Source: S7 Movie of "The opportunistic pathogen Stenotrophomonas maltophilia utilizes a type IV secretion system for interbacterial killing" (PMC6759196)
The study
The authors examine a type IV secretion system (T4SS) of the opportunistic pathogen Stenotrophomonas maltophilia K279a, related to one in the plant pathogen Xanthomonas citri that transfers toxins into other bacteria. They mix S. maltophilia with other bacterial species and test what role the T4SS has in their encounters.

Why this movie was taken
It belongs to a set pairing S. maltophilia and X. citri strains with or without a working T4SS. Here S. maltophilia ΔvirD4 lacks the VirD4 coupling ATPase of its T4SS. X. citri ΔvirB-GFP has all its chromosomal virB genes replaced by GFP under the virB7 promoter, so it lacks its T4SS and is green. S. maltophilia carries no fluorescent marker and appears dark. Single panel, phase contrast merged with GFP, cells pressed between an agar slab and a cover glass, 28°C. One frame every 15 min, clock (hours:minutes) from 00:00 to 04:30. Scale bar 5 µm.

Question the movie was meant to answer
When these two mutant strains are grown together, what happens to the cells of each species over time, including those in contact with the other species?

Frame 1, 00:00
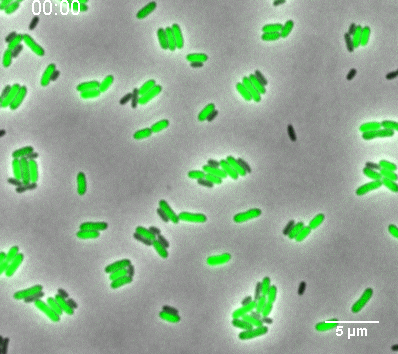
Two Gram-negative rods share a thin layer under agar, each stripped of its antibacterial T4SS. In related Xanthomonas, this T4SS spans the envelope and delivers toxins into a touching neighbour, where many attack the cell wall or membrane; cognate immunity proteins protect the producer, partly against its own toxins (PMC10933484). VirD4, the coupling ATPase, recruits these toxins to the channel. S. maltophilia ΔvirD4 should therefore keep its channel components but be unable to load toxins, while X. citri ΔvirB lacks the chromosomally encoded channel; X. citri has a second T4SS locus on a plasmid (PMC3953393). Its cytoplasmic GFP reports that the virB7 promoter is active, and because a lysing cell would spill its GFP, it also serves as a marker of envelope integrity.

The experiment asks whether contact alone harms either species once both antibacterial T4SSs are disabled. Deaths concentrated at contacts would point to another weapon, although K279a itself encodes no T6SS (PMC10732056); growth on both sides would support the T4SS as the cause of killing in the matched pairings.

At the start, both populations look intact. The larger X. citri rods retain GFP, including those pressed flank to flank against the smaller, unlabelled S. maltophilia. Some X. citri lie end to end, probably recently divided. Mixed clusters provide many interspecies contacts, while isolated cells of both species serve as internal controls.

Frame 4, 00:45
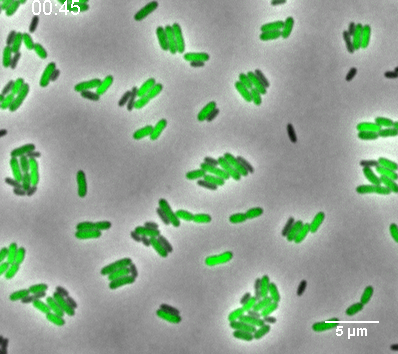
Both species are growing, and X. citri divides even in mixed clusters. Several of its rods elongate, constrict and separate into daughters, both away from and within groups containing S. maltophilia. S. maltophilia also lengthens, and one rod flanking X. citri appears to have split in two, so sharing a cluster is not stopping either cell cycle.

One X. citri cell does fail. In a trio made up only of X. citri, the lower rod keeps its GFP through 00:30 but has lost nearly all of it by 00:45, while its rod-shaped body remains. Such abrupt loss fits a breached envelope releasing cytoplasmic protein, with the wall still holding the shape; gradual promoter shutdown would be too slow. No S. maltophilia touches this cell, so it is probably a spontaneous death rather than a contact-dependent attack. The milder dimming across all X. citri is different, probably bleaching plus dilution by growth.

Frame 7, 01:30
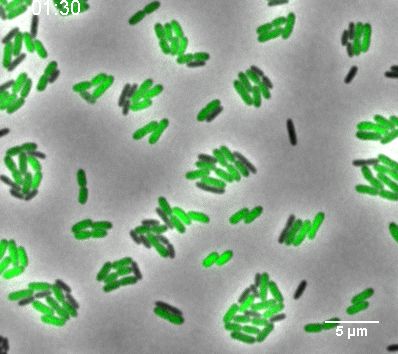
Both species keep growing and dividing while touching, so contact alone is not stopping either one's wall synthesis or septation. An X. citri rod lying along S. maltophilia above the most crowded mixed group splits by 01:30, as does another paired with a single S. maltophilia. The isolated, brightest X. citri constricts by 01:00, separates by 01:15, and its daughters then slide partly alongside each other, probably through growth and surface adhesion under the agar.

S. maltophilia also lengthens both alone and against X. citri, and some rods flanking X. citri now lie as two shorter cells end to end. No cell at an interspecies contact visibly loses its GFP or body, which argues against a fast contact-dependent weapon other than the T4SS, though slow toxicity remains possible.

The X. citri that lost its GFP earlier has become paler and has not grown, while its neighbours have, strengthening the case that its envelope leaked and it died.

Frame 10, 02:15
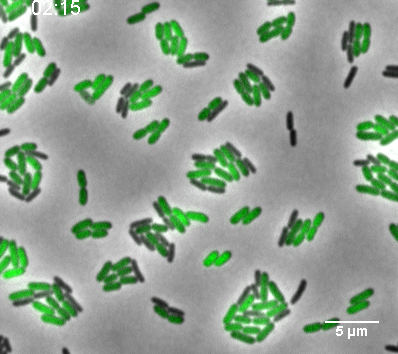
S. maltophilia now goes through a wave of divisions, and it does so whether or not it touches X. citri. The isolated rod right of centre lengthens and splits by 02:00, its projected area growing by about 28% over the interval. Rods bordering the central mixed cluster constrict and separate between 01:45 and 02:15, as does one flanking the X. citri row to its lower right. In the isolated pair near the bottom, both partners divide by 02:15 while still side by side, so each completes septation against the other species.

X. citri, in contrast, abruptly stops enlarging. X. citri-only groups had grown by about a quarter in the previous 45 min but gain only 1–2% here, and X. citri touching S. maltophilia stalls at the same time. Several rods still divide, including one paired with a single S. maltophilia, so septation continues in cells that no longer elongate. A stop this sudden after such fast growth argues against simply slow intrinsic growth, and its spread to untouched cells argues against poisoning by contact. A shared change, such as nutrient or oxygen shortage under the agar or accumulated light stress, is more likely, but a diffusible product cannot be excluded. GFP dims gradually across contacted and isolated cells alike, with no new abrupt loss.

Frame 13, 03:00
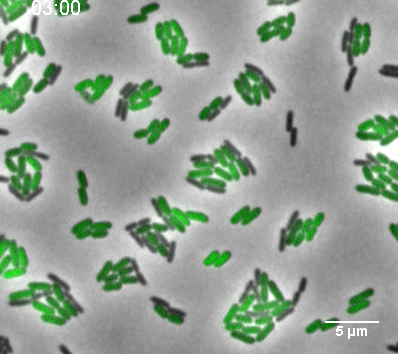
S. maltophilia keeps dividing, and contact does not prevent it, but its enlargement is now slowing as well. The isolated sisters right of centre gain only about 9% in area over these 45 min, against 28% in the previous interval, so even untouched S. maltophilia is leaving fast growth. The rod lying along an X. citri pair above the central cluster completes septation by 02:45, and so does the single rod beside the largest mixed group. One of that rod's daughters then extends to the edge of the group, creating a new interspecies contact with no visible damage by 03:00. Other S. maltophilia rods at cluster edges lengthen outward, where they probably meet least resistance.

X. citri hardly elongates, gaining only about 2% where it lies alone, but some late septa still resolve. In the row flanked by S. maltophilia, the daughters already pinched off by 02:15 come further apart, and a rod in an X. citri-only trio also splits. Division without growth, with and without S. maltophilia nearby, probably completes cycles begun earlier and points to conditions shared under the agar rather than contact poisoning. No further X. citri abruptly loses GFP, and the earlier leaked cell stays inert. The brief GFP rise at 02:30 also appears over unlabelled S. maltophilia and the dead body, so it is an imaging fluctuation, not promoter induction.

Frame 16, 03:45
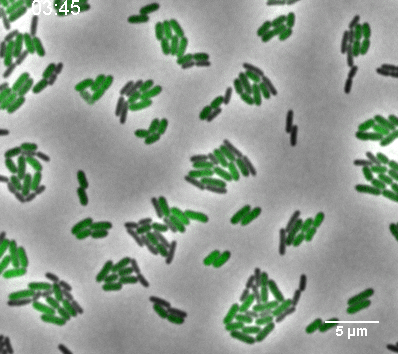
S. maltophilia starts another round of septation, again regardless of its neighbours, though it now adds little new length: the isolated sisters enlarge by only about 6% in 45 min. The divisions therefore mostly partition rods that had already elongated. The rods flanking X. citri pairs, one below the large upper X. citri group and one near the upper left edge, become two shorter cells by 03:45. So do rods along the outer side of the lower-left cluster, and the rod trailing from the upper-right group, which touches no X. citri. Beside one X. citri pair, a daughter pivots off its sister by 03:30, probably as the last wall link between them gives way and growth pushes them apart.

X. citri stays intact but almost static. In an X. citri-only foursome, cells swing out of alignment while their total area stays almost constant, so this is rearrangement rather than growth. Its GFP dims gradually whether or not S. maltophilia touches it. With so little growth, dilution can explain hardly any of this loss; bleaching or reduced expression is likelier. No new cell visibly leaks or lyses, so sustained contact remains harmless in any visible way, though X. citri's stall prevents a test for subtle growth inhibition during this interval.

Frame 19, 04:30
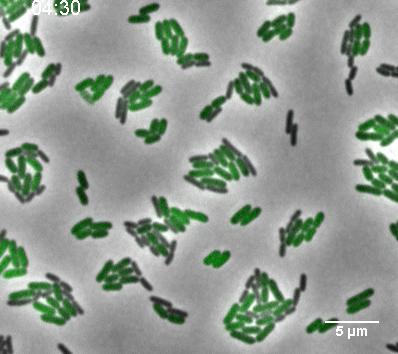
S. maltophilia keeps completing septation up to the end, including cells pressed against X. citri, although its enlargement is now slight, about 5% over the last 45 min for the isolated sisters. Both rods along the outer flank of the right-hand X. citri cluster become two shorter cells. At the edge of the lower central group, another divides and its outer daughter swings away, probably as the septal wall splits and growth pushes the sisters apart. A S. maltophilia daughter beside an X. citri pair now reaches the neighbouring mixed group, making a fresh contact with no visible damage by 04:30.

X. citri barely grows, with or without S. maltophilia beside it, but holds its shape and GFP. No further cell abruptly leaks; the one lost early, away from S. maltophilia, remains a pale, inert body.

Over 4.5 h, then, contact alone visibly kills neither species. In the companion recordings of this set, a working T4SS on either side leaves pale ghosts of the other species at contacts, so their absence here fits T4SS-dependent killing. X. citri touching S. maltophilia enlarged about as much as X. citri lying apart during the fast growth up to 01:30, which argues against strong contact inhibition early on; a mild effect, or one after the stall, remains untested.

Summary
The antibacterial T4SS delivers toxins from one bacterium into a touching neighbour, but neither partner here can use it: S. maltophilia lacks the VirD4 coupling ATPase and X. citri lacks its chromosomal virB genes. X. citri's GFP reports virB7-promoter activity, and its retention indicates an intact envelope.

From 00:00 to 01:30 both species lengthened, and many X. citri divided, including cells lying against S. maltophilia. X. citri-only groups enlarged by about 55% and an isolated S. maltophilia by about 85%. One X. citri abruptly lost most of its GFP by 00:45, without touching S. maltophilia, and never grew again.

Between 01:30 and 01:45 X. citri elongation stopped almost everywhere, with or without S. maltophilia nearby, although some cells still separated into shorter daughters. S. maltophilia divided both alone and in mixed clusters, but its enlargement slowed from about 02:15, to roughly 5–10% per 45 min even where isolated. Its later divisions mostly partitioned rods that had already elongated, and some daughters made new contacts with X. citri. GFP dimmed gradually in contacted and isolated X. citri alike, probably through early dilution plus bleaching or reduced expression.

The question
Both species survive together: neither visibly lyses at interspecies contacts, and both divide there. At 01:30 X. citri has divided beside S. maltophilia; at 02:15 both members of an isolated mixed pair have divided; at 03:45 and 04:30 crowded mixed clusters remain intact. The only clear death, by 00:45, lay away from S. maltophilia.

The movie answers the survival question clearly for this field and these 4.5 h. The companion movies show what killing looks like: S. maltophilia with its T4SS leaves pale X. citri ghosts at contacts, and X. citri with its T4SS leaves S. maltophilia ghosts. Together they support the T4SS as the cause. Growth is partly addressed: before the stall, X. citri enlarged by about 40–55% in mixed groups and about 45–55% in X. citri-only groups by the same measure, so strong inhibition is unlikely but a mild effect is not excluded.

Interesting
1. X. citri stops enlarging abruptly after 01:30, and S. maltophilia slows from about 02:15; some cells still divide into shorter daughters. Because untouched cells stall too, contact is not the cause. In the companion movie where X. citri keeps its T4SS, X. citri also plateaus, but later, near 02:30. Nutrient or oxygen limitation, or light stress, could stop elongation while committed divisions finish. The slowdown is clear, its cause uncertain. Image each species alone, varying light dose and medium; diffusible inhibition could be tested with spent medium.

2. One isolated X. citri starts unusually bright, and its daughters remain among the brightest at 04:30. This could reflect heritable virB7-promoter activity, or simply inherited stable GFP in slow-growing cells. The brightness is clear, the mechanism a guess. Add a constitutive second reporter and track lineages.

3. The X. citri that lost its GFP keeps a pale rod-shaped body for hours, with patchy residual signal late. Its membrane probably failed while its wall persisted. I am fairly confident it died, but not of why. Propidium iodide and faster imaging would test membrane failure; X. citri-only cultures would give the spontaneous death rate.

